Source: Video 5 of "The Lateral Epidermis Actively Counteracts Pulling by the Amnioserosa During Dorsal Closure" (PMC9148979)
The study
In dorsal closure, the left and right sheets of lateral epidermis move over the amnioserosa, a tissue of flat cells on the embryo's back, and meet at the midline. The authors use laser cuts and light-induced cell contraction to study the mechanics of the two tissues.

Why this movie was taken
To compare tissue-scale laser cuts at two stages. Left panel, "Before Closure" (elliptical stage); right panel, "During Closure". Living stage 13 or 14 embryos express E-Cadherin-GFP (white, cell outlines). A pulsed 355 nm laser cuts a 30 µm line in the lateral epidermis, parallel to its leading edge (its border with the amnioserosa). Green arrows are velocity vectors from particle image velocimetry; longer means faster. The meaning of the orange arrows is not stated. Spinning disc microscope, 1 frame per second; the printed clock runs from -00:20 to 00:59 (read as min:s, with 0 presumably the cut). No scale bar.

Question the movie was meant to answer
How does the tissue on each side of the cut move afterwards, and how do the two stages compare?

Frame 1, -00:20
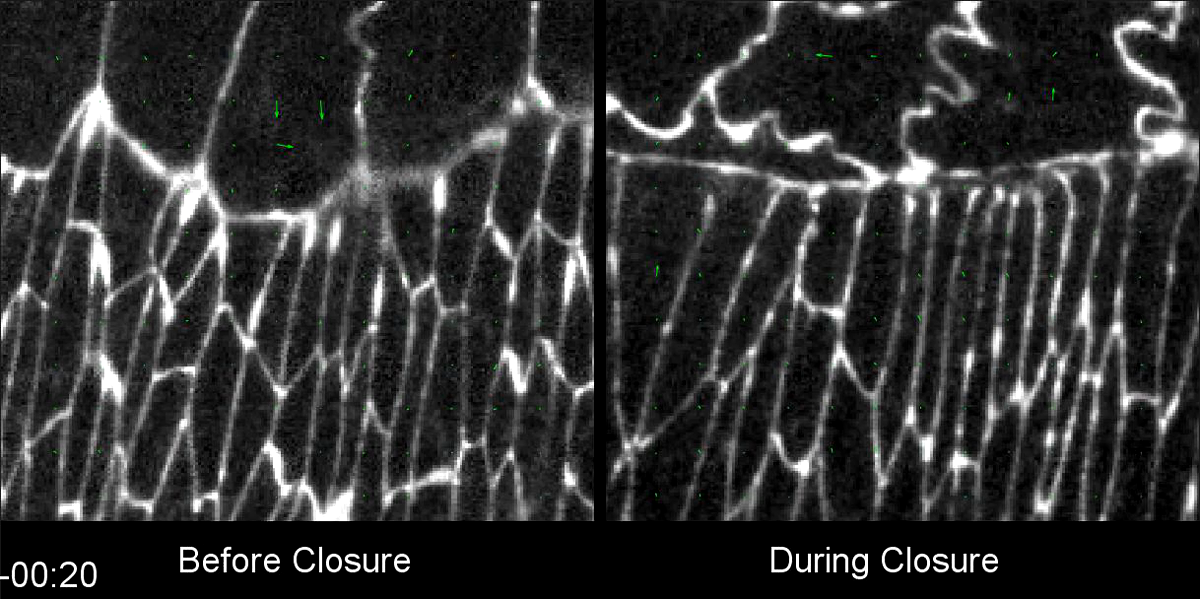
Two mechanically coupled epithelia meet here: large, flat amnioserosa cells, and the lateral epidermis, whose narrow cells lie with their long axes pointing toward the dorsal midline. E-Cadherin-GFP marks the adherens junctions that carry force within and between them. From other work, amnioserosa cells contract apically through pulsed actomyosin and pull on the epidermis, an actomyosin cable tightens along the leading edge, and the epidermis stretches and resists. Cutting parallel to that edge will sever the epidermal cells across their long axis; the initial recoil on each side reports the tension released, scaled by tissue drag.

Before the cut, both epidermises are nearly still, with tiny velocity vectors. The few longer ones lie in junction-poor amnioserosa interiors, where tracking is unreliable. Before closure, the leading edge is scalloped, peaking where mostly straight amnioserosa junctions attach, which suggests local pulling on an edge not yet evened out by a strong cable. During closure, the edge is much straighter, as expected if the cable is taut, and the front-row cells look longer and more parallel. Its amnioserosa junctions are strongly folded. In other work such wiggly borders mark amnioserosa before and early in closure and straighten by mid closure (PMC7642946), so this embryo is probably early in closure, and the straighter junctions of the younger one are not the usual order. Folded contacts are probably slack (PMC10775355), but contractility across the apical surface could still pull. Shape alone cannot give epidermal tension, hence the cut.

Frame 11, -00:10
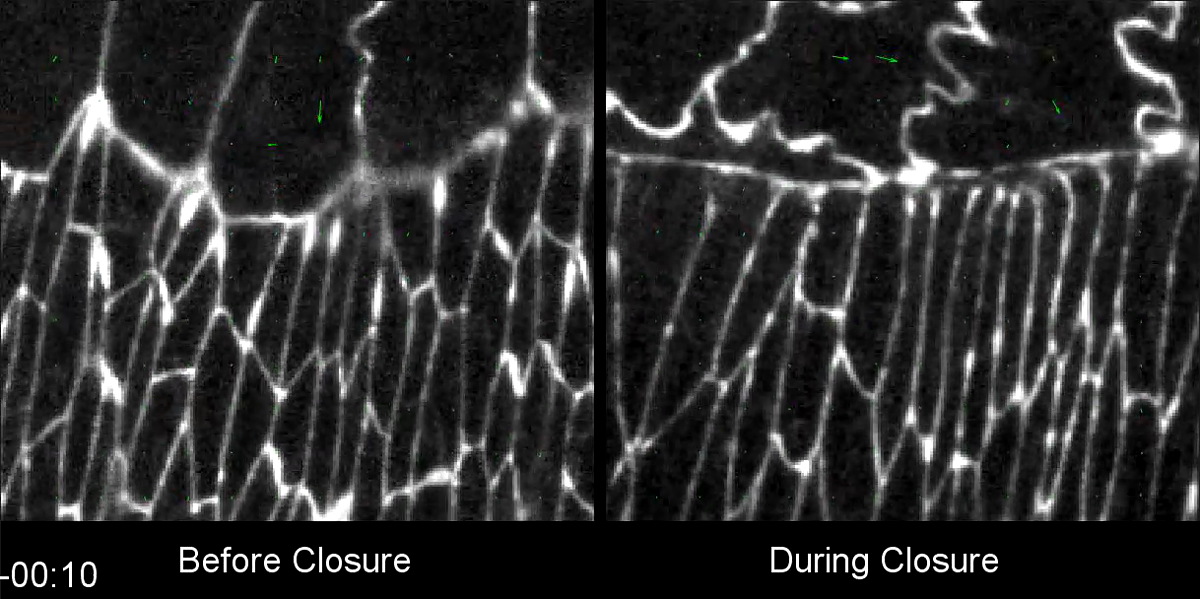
Neither tissue visibly deformed in these ten seconds: the shape of the leading edge, its attachment points and the epidermal junctions are kept at both stages, and even the folds in the during-closure amnioserosa junctions persist. Before closure, the whole field slides ventrally by a small fraction of a cell width, edge and epidermis together, so this is drift of the embryo or sheet rather than stretching. The kept shapes fit forces that are nearly balanced, with amnioserosa pull and any cable tension opposed by the stretched epidermis. Stillness therefore doesn't mean low tension, since a tightly stretched sheet and a slack one would look alike here.

The timescale also matters. In other work each leading edge advances on the order of 10 µm per hour, or a few hundredths of a micrometre in ten seconds, and amnioserosa cells pulse with periods of 1.5 to 6 minutes (PMC4656187), so neither process should show much yet. The few longer vectors in amnioserosa interiors keep changing place and direction while nearby junctions stay put, which supports reading them as tracking noise. This quiet baseline means that fast, coordinated movement after the cut can be attributed to released tension rather than to ongoing closure.

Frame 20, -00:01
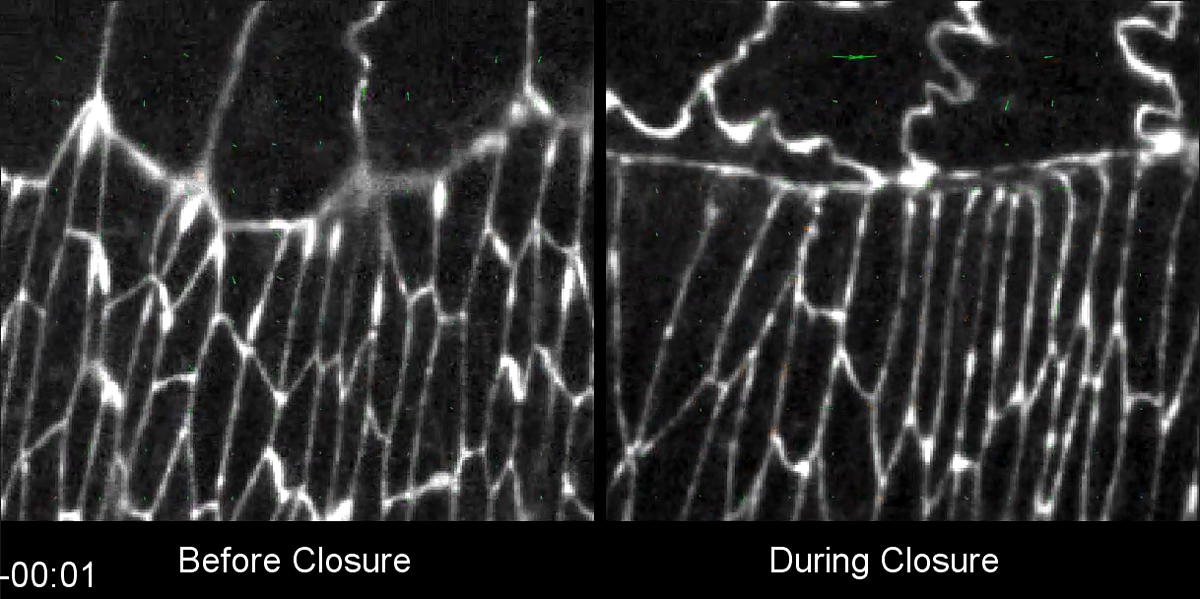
Both tissues keep their shape right up to the last second before the cut, so forces remain close to balance. The scallops before closure neither deepen nor flatten, and the folded amnioserosa junctions during closure neither straighten nor buckle further, so no contractile pulse or cable tightening large enough to reshape them is visible here. Before closure, leading edge and epidermis do slide ventrally together, a little faster than before but still by a small fraction of a cell width. Because both move alike, this is not a stretch, but the last frame before the cut is the right baseline for any recoil.

In the during-closure amnioserosa, long vectors in one cell interior point apart and then toward each other within about a second, while the cell's folded borders stay still. That again fits tracking noise where E-Cadherin is sparse, not real flow.

The coming test is therefore clean. If the epidermis carries tension along its cells' long axes, cutting across them should let the dorsal side move toward the amnioserosa and the ventral side pull back, fastest at first. A slack sheet would barely open.

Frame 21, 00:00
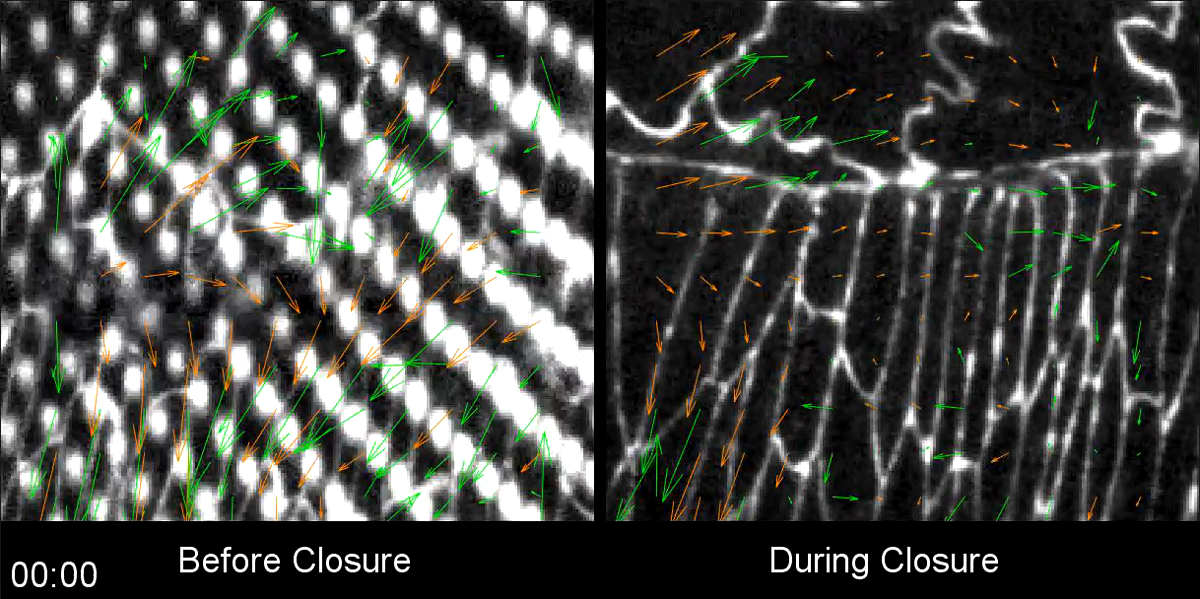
The laser is now firing into the before-closure epidermis, but neither tissue yet shows a mechanical response. Before closure, repeated bright spots cover epidermis and amnioserosa alike; they are most likely laser light caught through the spinning disc, not E-Cadherin. Where junctions show between them, such as at the tallest leading-edge peak, they remain near their earlier positions, and the cut itself cannot be made out.

During closure, the epidermal junctions still run unbroken, the leading edge is straight, and the amnioserosa junctions keep their folds, so this epidermis looks intact and still loaded.

The sudden long vectors therefore cannot be read as recoil in this frame. Before closure they probably track the spots. During closure they diverge on one side, dorsally and ventrally, without matching junction movement; they may compare this frame with the next, or be tracking errors. The smoothly varying orange arrows could be interpolated replacements, but that is a guess. Released tension must be judged from junction movement once the flash clears.

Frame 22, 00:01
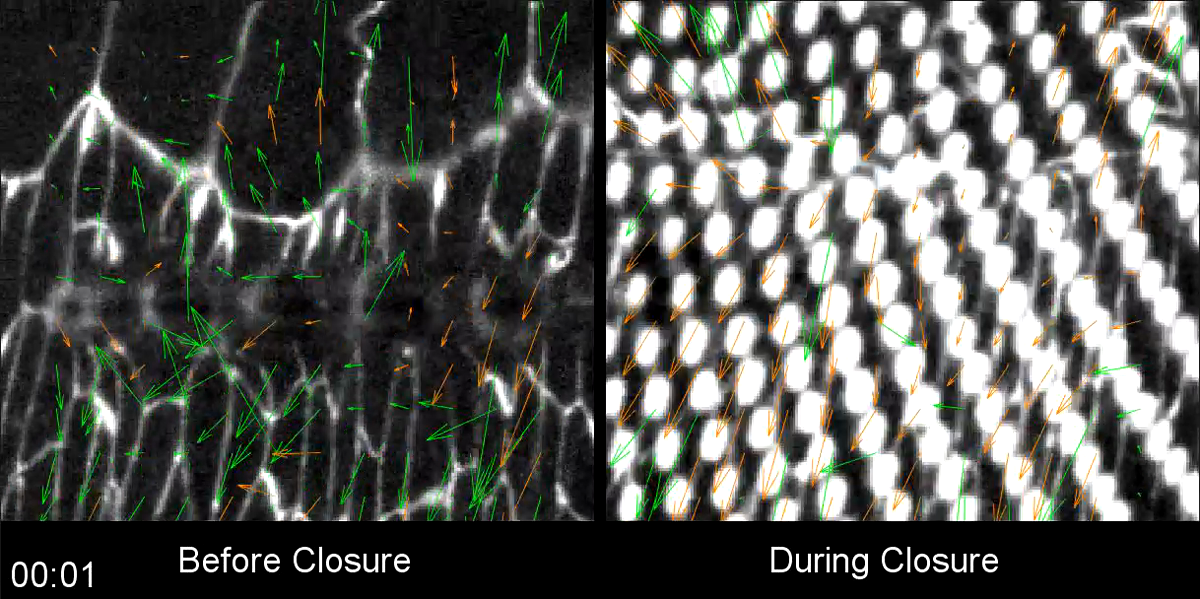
Before closure, the epidermis has now been severed and is already recoiling, which shows it carried tension along its cells' long axes. A band parallel to the leading edge has lost almost all its continuous junctions. Short junction stubs remain on both sides, several thick and bright, as if loaded contacts shortened and gathered their E-Cadherin once they were no longer stretched. Tilting or defocus could also thicken them. Bleaching could darken the band, so its full width shouldn't be taken as recoil.

The intact junctions beyond the band give the recoil directly. Compared with the last frame before the flash, the ventral epidermis has jumped ventrally and the leading edge, its tallest peak and the attached amnioserosa junctions have jumped dorsally about half as far. The edge stays continuous and scalloped with its contacts attached, so the cut spared that border, but its angular central trough is now a smooth arc, as expected when ventral cells stop holding it down. Vectors point largely ventrally below the cut and, more patchily, dorsally above it, which agrees, although any calculated against the flash frame are unreliable.

During closure, laser spots now hide the tissue, so its cut comes about a second later on this clock and its response can't yet be judged.

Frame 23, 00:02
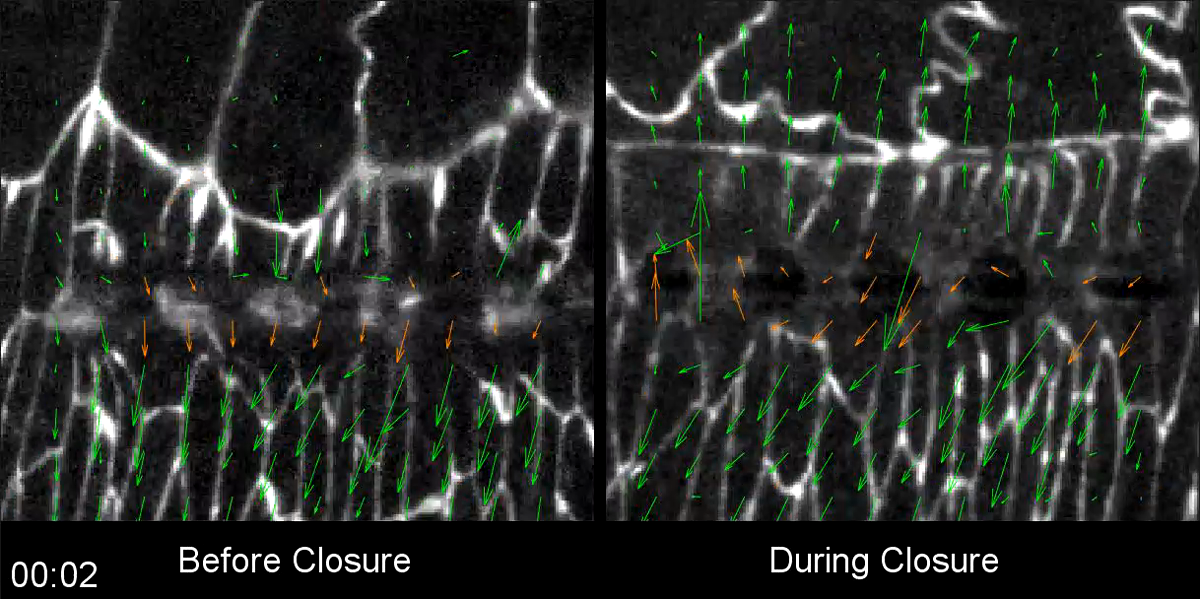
During closure, the severed epidermis is now recoiling in both directions, so its cells were under tension along their long axes. Short junction stubs flank a dark band, which may be partly bleached. Ventral epidermis and the middle of the leading edge have moved apart by about equal amounts, slightly obliquely, along the slant of the cut cells. The edge stays fairly straight, and the adjoining amnioserosa follows with its junctions still folded, though points farther from the edge have moved only about four fifths as far, so this strip is shortening. It can probably pull through its apical cortex even with slack contacts. A taut cable could help the edge move as a unit.

Before closure, the release is lopsided at this moment: ventral epidermis still retracts, while the leading edge and amnioserosa have stopped or slipped back very slightly after their first dorsal jump. Compared at the same delay after each flash, ventral recoil is similar at the two stages, but the middle of the edge has jumped more than twice as far during closure.

The during-closure vectors are coherent right after the flash, which suggests each frame is compared with the next. The before-closure vectors instead match the movement since the previous frame.

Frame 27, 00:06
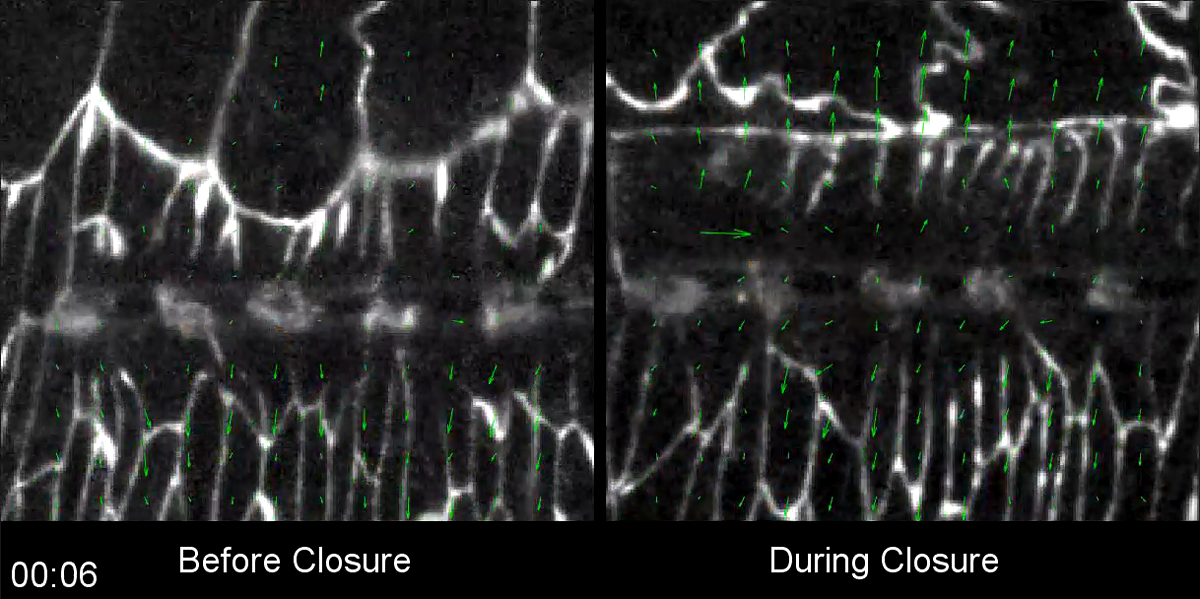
During closure, the severed epidermis keeps opening but is losing speed. The leading edge and its attached stubs travel well dorsally, the ventral stubs retract by a similar amount, and vectors on both sides shorten steadily. This suits a stretched sheet spending its stored tension against viscous drag. The amnioserosa moves dorsally with the edge, though a little less, its junctions still folded, which strengthens the case that it shortens by pulling through its apical cortex.

Before closure, the release remains lopsided. Ventral epidermis retracts about two thirds as far as during closure, and the leading edge, after its pause, advances dorsally about a third as far as its own ventral side and a quarter as far as the during-closure edge, keeping its scallops. Since tension pulled equally on both margins before the cut, the dorsal side probably resists more, perhaps through a stiffer amnioserosa, higher drag, or anchorage to uncut flanks.

Hazy patches now line both cuts at the laser's spacing and stay nearly put as the stubs retreat, so they are probably laser damage or debris rather than re-forming E-Cadherin junctions. Neither wound is closing yet.

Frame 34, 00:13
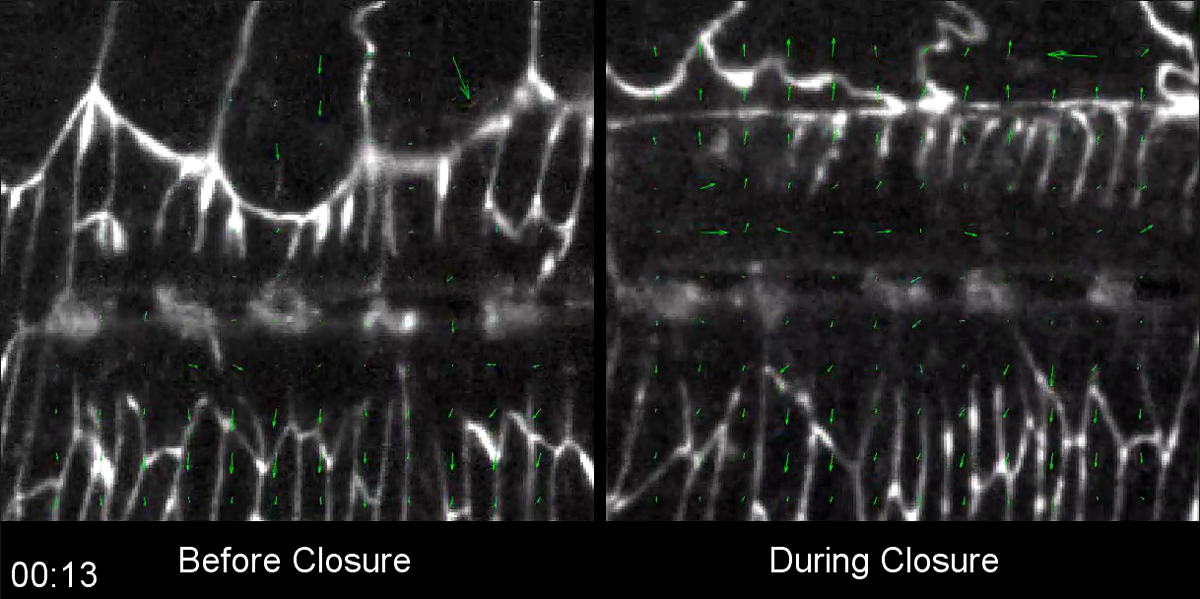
The cut epidermis is still relaxing at both stages, and the clearest difference lies on its dorsal side. Ventral epidermis retracts by nearly the same amount in both embryos over these seven seconds. During closure, the middle of the leading edge moves dorsally just as far, with the amnioserosa alongside. Before closure, the edge also creeps dorsally, but only about a fifth as far as its ventral side, and the scallops keep their shape.

Vectors in the during-closure tissue continue to shorten, as expected when elastic tension runs down against viscous drag. Both ends of its visible leading edge have advanced only about half as far as the middle, one more than the other, so the edge, which first sagged ventrally, is now nearly level with a slope at one end. The ends are probably held by uncut epidermis beyond the cut. The amnioserosa junctions travel with the edge without unfolding.

Similar ventral retraction makes a large difference in ventral mechanics less likely, and points to dorsal resistance: before closure, the amnioserosa or edge may yield less. Neither wound shows contraction or resealing.

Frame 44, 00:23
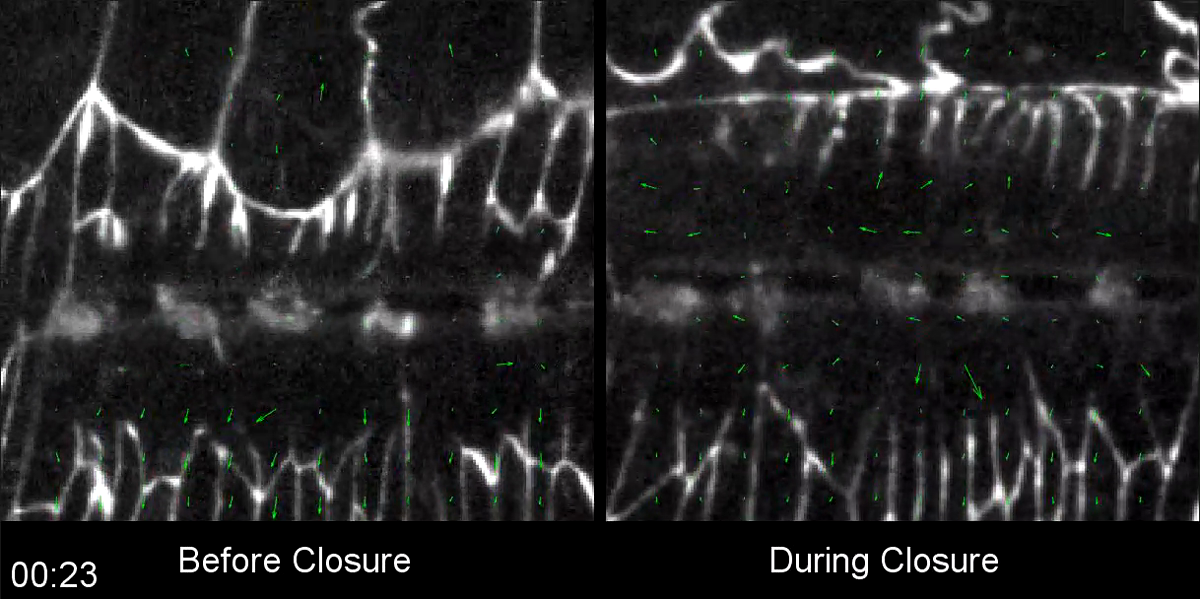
Epidermal tension keeps running down at both stages. During closure, the leading edge still moves dorsally, now about two thirds as far as the ventral stubs retract, yet far more slowly than at first, and vectors along the edge have shrunk to short dashes. That suits a stretched sheet approaching a new force balance. The edge remains intact, its ends still advancing less than its middle, and it carries the folded amnioserosa junctions with it.

Before closure, ventral epidermis retracts about as far over these ten seconds, so its recoil is fading at much the same pace. The leading edge and the amnioserosa attached to it creep dorsally, but only about a fifth as far as the during-closure edge, and the scallops persist. A slow creep like this is what drag alone could give, as well as elastic restraint or anchorage, so the movement does not yet say which holds the dorsal side back.

Neither wound margin is drawing inward, so repair contraction isn't visible. The changeable vectors inside the junction-free band are probably tracking noise.

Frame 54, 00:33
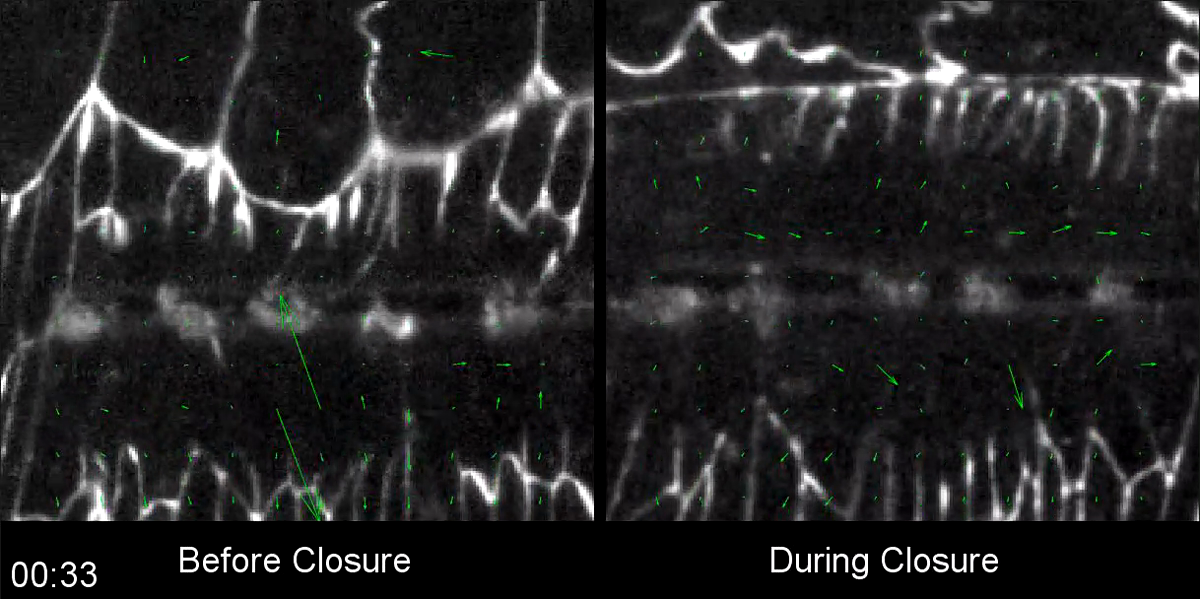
Both wounds are still widening, and most of the remaining movement is now ventral. During closure, the leading edge shifts dorsally only about half as far as the ventral stubs retract, so the earlier symmetry is gone. The dorsal side seems to be nearing its new balance sooner, perhaps because the amnioserosa has less shortening left to give or because uncut flanks hold the edge. The edge stays intact and the amnioserosa junctions travel with it, still folded.

Before closure, ventral epidermis keeps retracting by a comparable amount, while the leading edge creeps dorsally about a third as far as the during-closure edge. The edge's middle also slides a little along the embryo's long axis, and its scallops and attachments persist. Greater resistance on this dorsal side remains the better reading.

Such prolonged ventral retraction, long after the fast phase, suggests slow viscoelastic relaxation; active shortening of the ventral cells is possible but untested here. The large opposed vectors match no junction movement and are tracking errors. Neither margin shows repair contraction.

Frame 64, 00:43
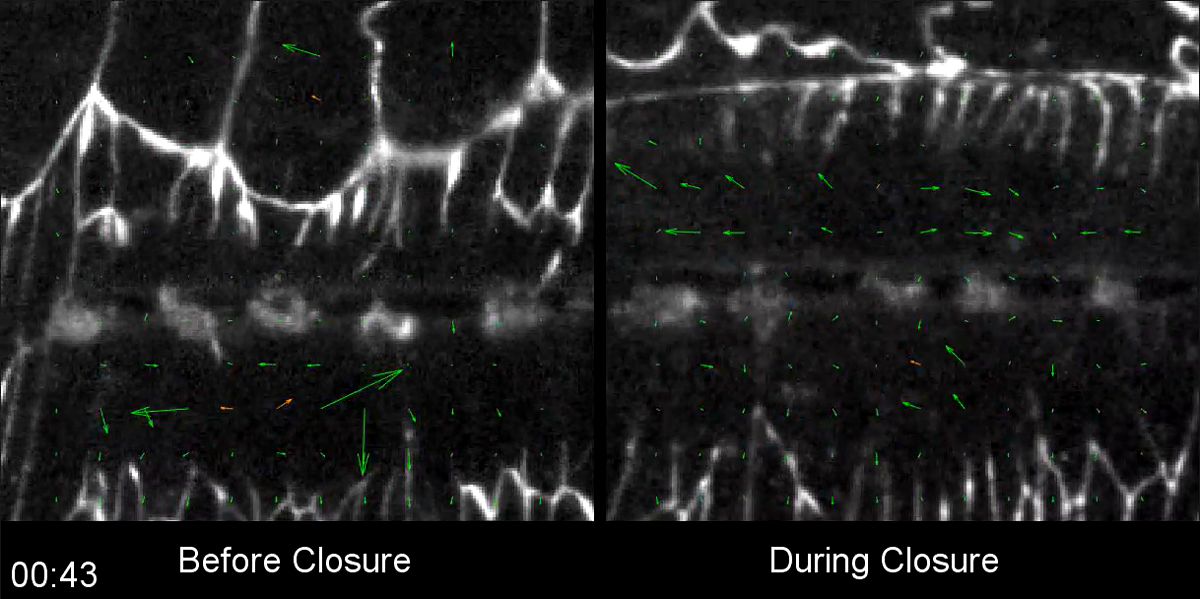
The dorsal side is settling at both stages, while the ventral epidermis is still giving way. During closure, the leading edge and its folded amnioserosa junctions shift dorsally about a third as far as the ventral stubs retract. Their first fast recoil has become a slow creep. Before closure, the ventral stubs move at least as far, but the scalloped edge shows barely any dorsal advance; the edge's middle slides slightly along the embryo's long axis instead. An edge that crept and is now almost still, while its ventral side keeps moving, looks more like elastic restraint than drag alone.

Uncut epidermal junctions at one flank of the before-closure wound still run past it, joining the leading edge to the ventral epidermis. They are a plausible anchor, though they should restrain both margins, so a stiffer amnioserosa or edge may also contribute.

The lasting ventral creep probably reflects slow rearrangement within the epidermis, such as cytoskeletal turnover, but these outlines cannot show that. The long, shifting vectors lie in junction-poor areas and are tracking noise. Neither margin draws inward, so the wounds are not visibly closing.

